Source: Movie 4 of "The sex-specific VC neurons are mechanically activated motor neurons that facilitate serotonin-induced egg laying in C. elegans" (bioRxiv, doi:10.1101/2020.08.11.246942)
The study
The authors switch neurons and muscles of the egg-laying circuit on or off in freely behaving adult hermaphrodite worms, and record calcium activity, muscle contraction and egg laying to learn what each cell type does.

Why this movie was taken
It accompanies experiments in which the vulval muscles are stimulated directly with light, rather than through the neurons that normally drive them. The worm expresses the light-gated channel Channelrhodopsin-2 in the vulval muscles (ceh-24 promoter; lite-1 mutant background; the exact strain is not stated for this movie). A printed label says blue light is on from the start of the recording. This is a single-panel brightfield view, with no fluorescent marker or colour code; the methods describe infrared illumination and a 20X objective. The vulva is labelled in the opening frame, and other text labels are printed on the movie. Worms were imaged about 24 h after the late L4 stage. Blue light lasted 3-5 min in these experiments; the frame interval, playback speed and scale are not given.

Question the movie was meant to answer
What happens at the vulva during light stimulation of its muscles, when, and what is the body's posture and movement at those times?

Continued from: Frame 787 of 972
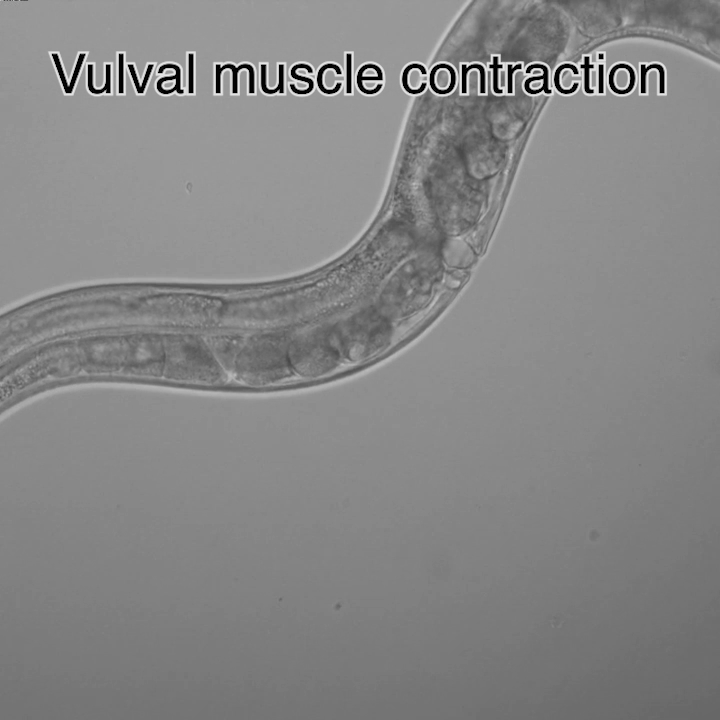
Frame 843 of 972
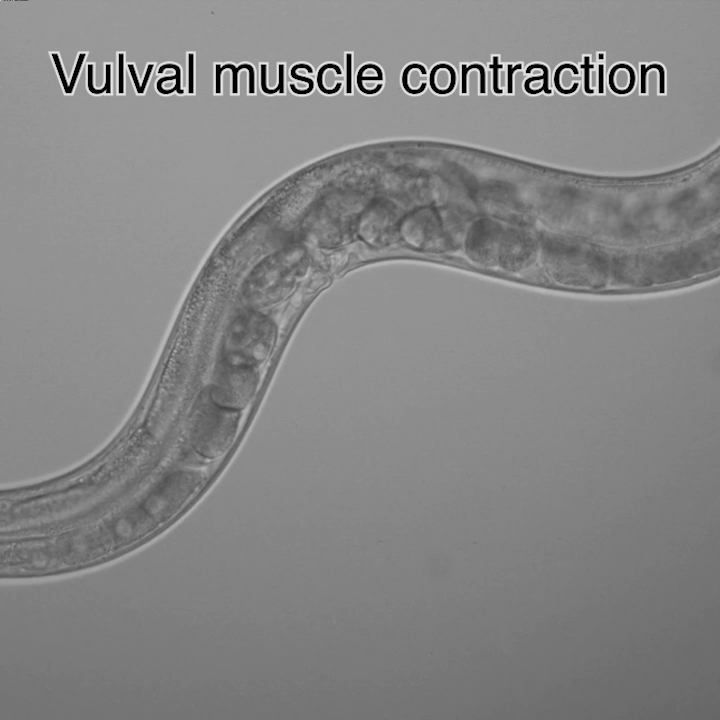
The vulval muscles probably stay contracted, but the opening and the uterine passage close down together as the vulva leaves ventral convexity, straightens and enters the next ventrally concave bend. The contraction label persists, no laying label comes on, and no egg leaves. The clear pocket above the slit stays broad until the body straightens, then flattens into a narrow, folded space, while the lips draw back to a small notch. The embryos flanking it come closer together, nearly meeting above the passage, but neither enters.

This reverses the stretch-linked opening of the last interval and repeats the narrowing seen one cycle earlier. Passage shape therefore follows body bending while the light stays on. Ventral body-wall shortening probably compresses the passage against Channelrhodopsin-2-driven muscle tone, although cyclic changes in vulval muscle force, or slight rolling, could contribute.

Crowding has returned, as it did before the last silent cycle, so it alone does not predict an egg at the next ventral lengthening.

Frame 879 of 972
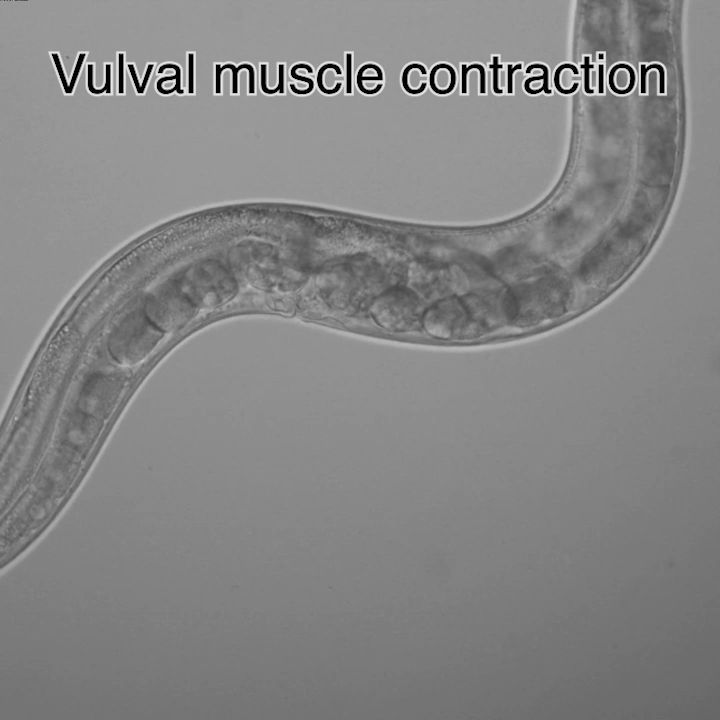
The ventrally concave bend packs the uterus tightly around the passage, but the vulval muscles still expel nothing. The contraction label persists, the lips stay a small notch, and no egg appears as the vulva passes the deepest part of the bend and nears the transition to convexity.

The two flanking embryos press together above the slit until only a thin line separates them, and the folded clear tissue flattens against the ventral wall. By the end, the near end of the trailing embryo appears to tip ventrally toward the slit, while the large leading embryo moves down close to the wall beside it. This is closer to lining up an egg than in the last silent cycle, though rolling could mimic part of it.

Ventral body-wall shortening probably drives the packing, while Channelrhodopsin-2-driven tone keeps the slit only partly open. The laying label came on around this phase before the fourth and fifth eggs but remains absent here. The coming ventral lengthening will show whether either embryo is drawn into the passage or pulled away again.

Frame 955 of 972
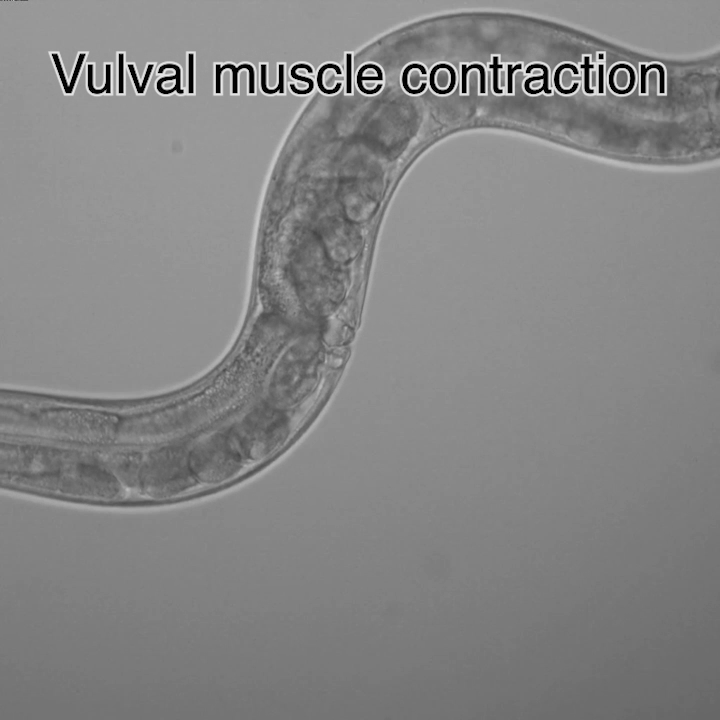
The next ventral lengthening reopens the space above the slit in the stimulated vulva, but the uterus still supplies no egg. As the vulva leaves concavity, the thin line between the flanking embryos quickly widens into a clear pocket. Unlike the previous cycle, the mouth of the passage does not open onto an empty cleft: a small rounded mass with a dark border bulges into it between the lips and stays there through the convex bend, with only the contraction label showing. It is far smaller than an egg, and may be folded vulval or uterine lining pushed toward the slit, or trapped material; brightfield cannot tell.

The two embryos stay beside the pocket rather than entering it. The apparent ventral tipping of the trailing embryo in my last note therefore did not lead to loading, and may have been rolling.

This second consecutive silent cycle repeats the widening of the pocket, so Channelrhodopsin-2-driven tone plus ventral stretch looks sufficient to spread the passage but not to expel an egg. Embryos remain nearby, so poor alignment, too little pushing force or the mass in the mouth is more likely than exhausted supply. Weaker muscle force as stimulation continues is also possible, and brightfield cannot exclude it.

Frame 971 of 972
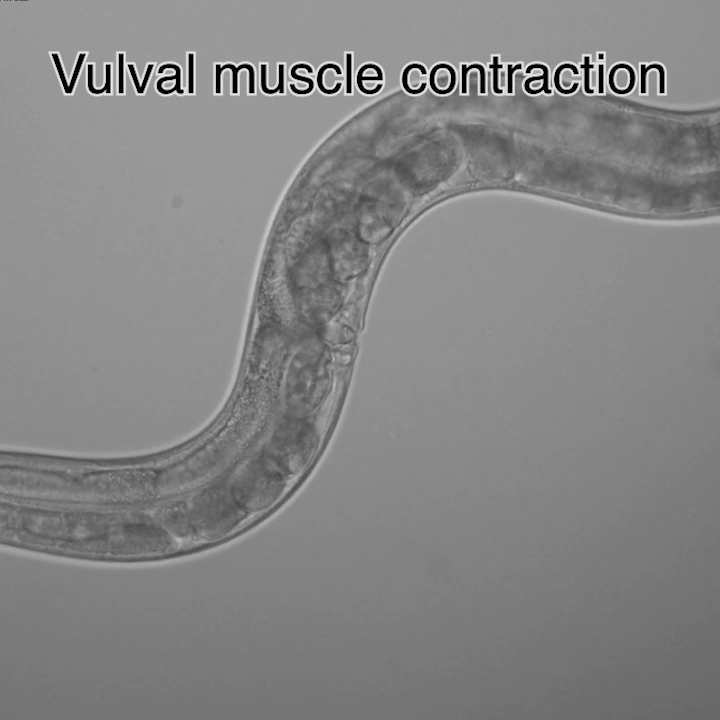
The vulval muscles keep their tone, by the label, as the recording ends, but the uterus still delivers no egg. The vulva comes out of ventral convexity into a nearly straight stretch, approaching the concave bend ahead. The pocket above the slit flattens only slightly, with the flanking embryos still beside it and the small dark-bordered mass still at its mouth, so the slit shows only a shallow notch. This looks like the start of the closure seen in the last cycles, but the movie stops before concavity could complete it.

Over the whole movie, direct Channelrhodopsin-2 drive of the vulval muscles was followed by five eggs, yet release stayed intermittent while the contraction label persisted. Four eggs left during ventral lengthening; the first left at a bend transition as concavity approached. Muscle tone therefore seems able to hold the slit partly open, while body bending and probably egg alignment limit expulsion. HSN or VC feedback, or muscle fatigue, remains possible, and one worm without an unstimulated control cannot settle which matters.

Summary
Vulval muscles open the slit through which the uterus expels eggs, and here Channelrhodopsin-2 should depolarise them directly. Times are frame numbers, because the frame interval is unknown. At frame 1 the uterus is loaded and the vulva appears closed. The first egg appears at 113, two more together at about 311, a fourth at 415 and a fifth at 583, with the contraction label persisting between bouts. Each exit takes only about two frames.

The worm keeps crawling, so body bends pass the vulva repeatedly. Ventral concavity narrows the passage and crowds embryos around it (361-387, 717, 843-879), while ventral convexity widens it into a clear channel or pocket (317-341, 601-645, 741-801, 897-953). Two late cycles yield no egg although embryos remain on both sides; in the last, a small rounded mass sits in the mouth of the passage. Stimulated muscle tone probably holds the slit partly open, while bending, egg alignment and pushing force limit release. Neuronal feedback or declining muscle force could also contribute.

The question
The movie answers this partly. During stimulation, the vulval muscles are labelled as contracted almost throughout, but five eggs leave in four intermittent bouts. The first egg appears as the vulva crosses from ventral convexity toward concavity. The second and third leave well into ventral convexity, after an egg has sat over the parted slit for 20 frames or more. The fourth leaves just before, and the fifth at, the transition from concavity to convexity. The egg-laying label runs 20-50 frames ahead of every release, so it does not time the muscle event. In unstimulated worms, egg-laying calcium transients start as the ventral side begins to shorten after its most relaxed state (PMC5142809); only the first egg is broadly consistent with that part of the cycle.

The worm is crawling before each release. It nearly stops for about 20 frames after the first egg, halts and slips back slightly for about ten after the fourth, and briefly slows to about half speed after the fifth; no pause accompanies the second and third. Frames 717-787 and 879-955 show the same lengthening without release. Latency cannot be judged because the opening is a held still, and calcium activity and dependence on light need a reporter and an unstimulated control.

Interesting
1. The vulva opens without an egg after the double release (317-341), after the fifth egg (601-645) and in the next convex phase (741-787). Egg loading can therefore limit release when the slit is open. It is not the only limit, because before the double release an egg waited over the parted slit (285-307). The empty opening is clear; the cause is moderately likely. Imaging uterine and vulval muscle calcium with marked eggshells would test it.

2. The worm stops or slows after three of the four release bouts. VC neurons are known to slow locomotion at egg release (PMC5142809), and in the companion Movie 5, stimulating the vulval muscles is followed by a sustained rise in VC calcium. The pauses are clear for the first and fourth eggs; VC feedback as their cause is a guess. Repeating this stimulation with the VCs silenced, while measuring speed, would test it.

3. The passage narrows in concavity and widens in convexity while the contraction label persists (717-955). Body-wall muscle may deform the passage mechanically. The correlation is good but rolling could exaggerate it. Immobilising stimulated worms, or bending anaesthetised ones, while recording vulval calcium would separate mechanical shape change from rhythmic muscle activity.

4. Laying stops after the fifth egg, although embryos remain. Reduced uterine pressure, poor alignment, Channelrhodopsin-2 desensitisation or muscle fatigue could explain this, and in the last cycle the mass at the mouth of the passage. Confidence in any one cause is low, from one worm and two silent cycles. Varying egg load and light duration, with calcium imaging and worms lacking HSN, would help distinguish them.

